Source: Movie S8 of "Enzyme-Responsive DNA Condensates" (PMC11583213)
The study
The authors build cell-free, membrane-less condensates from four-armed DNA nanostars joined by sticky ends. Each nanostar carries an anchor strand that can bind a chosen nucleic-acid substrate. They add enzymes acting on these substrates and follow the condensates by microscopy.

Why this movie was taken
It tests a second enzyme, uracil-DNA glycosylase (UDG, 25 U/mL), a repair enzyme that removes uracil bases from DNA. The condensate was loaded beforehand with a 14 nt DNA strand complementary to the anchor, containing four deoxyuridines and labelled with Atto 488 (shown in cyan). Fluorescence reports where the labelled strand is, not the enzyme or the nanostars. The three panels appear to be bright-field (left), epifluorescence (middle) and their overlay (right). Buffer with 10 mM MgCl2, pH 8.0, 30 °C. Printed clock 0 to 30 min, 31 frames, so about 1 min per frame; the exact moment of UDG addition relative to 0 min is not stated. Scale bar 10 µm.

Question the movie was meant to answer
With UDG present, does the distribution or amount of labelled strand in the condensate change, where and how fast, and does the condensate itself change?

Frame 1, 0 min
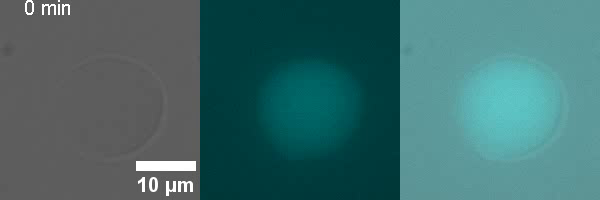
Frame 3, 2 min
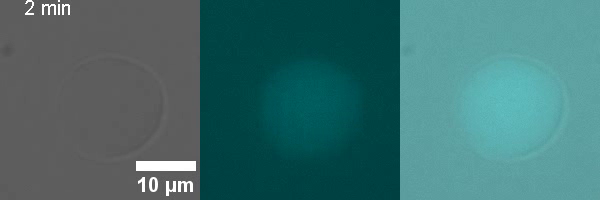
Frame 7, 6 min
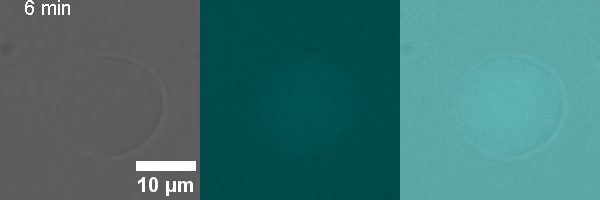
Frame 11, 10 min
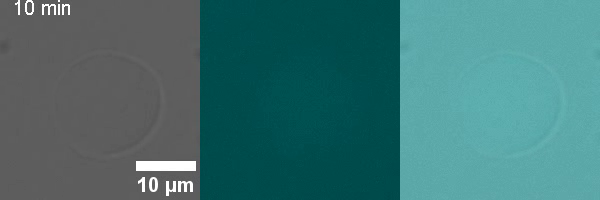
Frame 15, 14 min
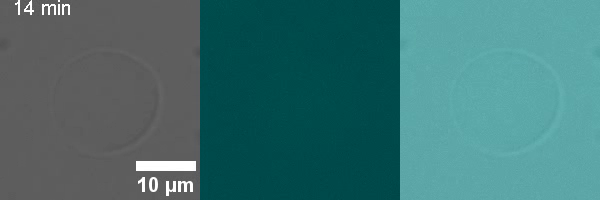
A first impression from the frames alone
The droplet loses its cargo everywhere at once, with no moving front. The frames show the labelled region fading while it keeps a width of about 15 µm, with no bright core left behind. My notes record a shrinking core with RNase H in the same condensate family. Different spatial patterns in one dense phase suggest that the balance between enzyme entry and enzyme reaction sets the pattern, and the network's permeability does not set it alone. UDG probably spreads through the droplet faster than it reacts at 25 U/mL. Epifluorescence has no optical sectioning, so a thin depleted shell could be missed.

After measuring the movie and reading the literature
UDG emptied one DNA droplet evenly throughout
In the one droplet filmed at this UDG dose, the labelled strand faded at nearly the same rate from centre to rim instead of from the outside in, although the paper calls the loss a "dissociation wave"; why it is even was not tested.

What could not be tested comes first. The enzyme was not labelled, there are no optical sections of this condition, and only one droplet was filmed at 25 U/mL UDG with the 14 nt strand. The pattern can be measured; its cause is inferred.

In that droplet (1 of 1), centre, middle and rim lose signal on the same curve, 0.231-0.235 per min, half-time about 3 min. The half-maximum radius stays at 7.2-7.6 µm while 88% of signal disappears. The medium brightens meanwhile, so strand is leaving. The missing front is not blindness: similar optics show a shrinking core with RNase H (S2) and an inward ring as the same uracil strand loads (S7). A simulated front carrying the observed loss would have halved the apparent width.

One measurement goes the other way. The blurred outer border, beyond 8.3 µm, faded faster than the centre at 4-8 min and evened out by 10 min. Focus or compression may explain it, since the fitted edge sharpened at the same time, but a depleted skin of about 0.3 µm cannot be excluded.

The simplest explanation is transport faster than reaction (about 75%). A reaction-diffusion simulation excludes effective diffusion of 0.03 µm2/s or less for enzyme or freed strand, and mildly disfavours 0.1. A related condensate passes a 16 nt strand at 10-40 µm2/s. Melting of intact strand followed by digestion outside is unlikely, since that strand is strongly recaptured inside, but it was not tested. Uracil removal and later duplex dissociation cannot be separated.

The first reader's wider claim, that entry versus reaction sets the pattern, is only partly supported. UDG is the larger enzyme (5.8 v 2.2 nm) yet gives the flatter pattern, but cargo, dose and units change together. UDG is not always uniform: with 25 nt cargo in a patterned core, loss is edge-first in 3 of 3 mapped droplets (S13b), and si_015 fades and shrinks.

The paper calls Movie S8 a "dissociation wave". Its stills show dimming without shrinkage (Fig. 2g), and its radial maps cover only 50 and 0 U/mL (S7f) and are too coarse to decide. Enzyme action inside DNA droplets is known (PMC10275875), as are strand-loading fronts (PMC9523701). What is left as new is small: a quantified flat unloading profile in one droplet, a rough transport bound, and a correction to a word.

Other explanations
1. Edge-first loss hidden by lack of sectioning (8%). For: transient faster loss in the outer border. Against: a front carrying this loss would halve the projected width; S2 and S7 fronts are visible. A depleted skin of about 0.3 µm or less is not excluded.
2. Enzyme entry or an early front before frame 1 (not exclusive with the main reading; 15% that it shaped the pattern). For: population ratio already reduced in Fig. 2h. Against: label in frame 1 fills the later bright-field outline.
3. Intact strand melts off and UDG destroys it outside (7%). For: UDG also acts on single strands; the no-enzyme control cannot exclude exchange. Against: the intact strand is strongly trapped (slow inward ring in S7), so escape should deplete the edge first. Not tested directly.
4. Slow escape of freed strand sets the pace (5%). Against: predicts a narrower profile. For 25 nt cargo this remains a live explanation.
5. Bleaching, focus or display scaling (2%). Against: rising background, stable no-enzyme control, constant half-maximum width. Focus may affect the border.
6. A variant inside the main reading: duplex dissociation after uracil removal, not the enzyme step, is slow (about 30% of it). Also uniform; not separable. Absence of a lag is uninformative as addition time is unknown.

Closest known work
Nearest opened: PMC11583213 (source, passages and figures): same data; calls it a wave.
PMC9523701 (opened by passages): related condensates, strands enter as inward fronts; 16 nt strand D = 1-4e-7 cm2/s. Differs: loading and displacement, no enzymatic unloading in the passages read.
PMC10275875 (opened by passages): restriction enzymes penetrate DNA nanostar droplets and act inside. Same: enzyme acts in the interior. Differs: it cuts the scaffold and makes vacuoles.
Abstract only: PMC12373509 (sharp ballistic fronts in DNA model condensates), PMC13439265 (enzyme degradation of nanostar hydrogels), PMC10907372 (reaction control of DNA condensation).
Established knowledge: slow reaction with fast transport gives uniform conversion (small Thiele modulus).
Left as new: a measured flat cargo-unloading profile for one UDG-treated droplet, contrary to the word "wave", and a rough lower bound on transport.

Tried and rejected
- Sinc (diffusion-limited escape) fit: worse in bright frames, tied in faint ones, and needs a radius of about 70 px, larger than the droplet.
- Shrinking-core simulation: rejected.
- Bleaching as the cause: rejected.
- My earlier bound of 0.3 µm2/s for transport: lowered to about 0.1, because it leaned on an exact droplet radius.
- Sphere fits to RNase H frames gave unphysical blur (15-25 px) and hit an amplitude bound in S5; only half-maximum radii are used.
- S5: almost gone by its second frame; one usable frame (core 27 px, outline 50 px), so no movement is shown.
- si_015: half-maximum width 156 to 116 px as intensity fell 232 to 42 over 120 min. Thresholded rendering and a graded starting core, so not a clean counter-example; but si_017 stays steady for 120 frames, so rendering alone does not cause shrinkage.
- Size dependence: not testable, one droplet at 25 U/mL.

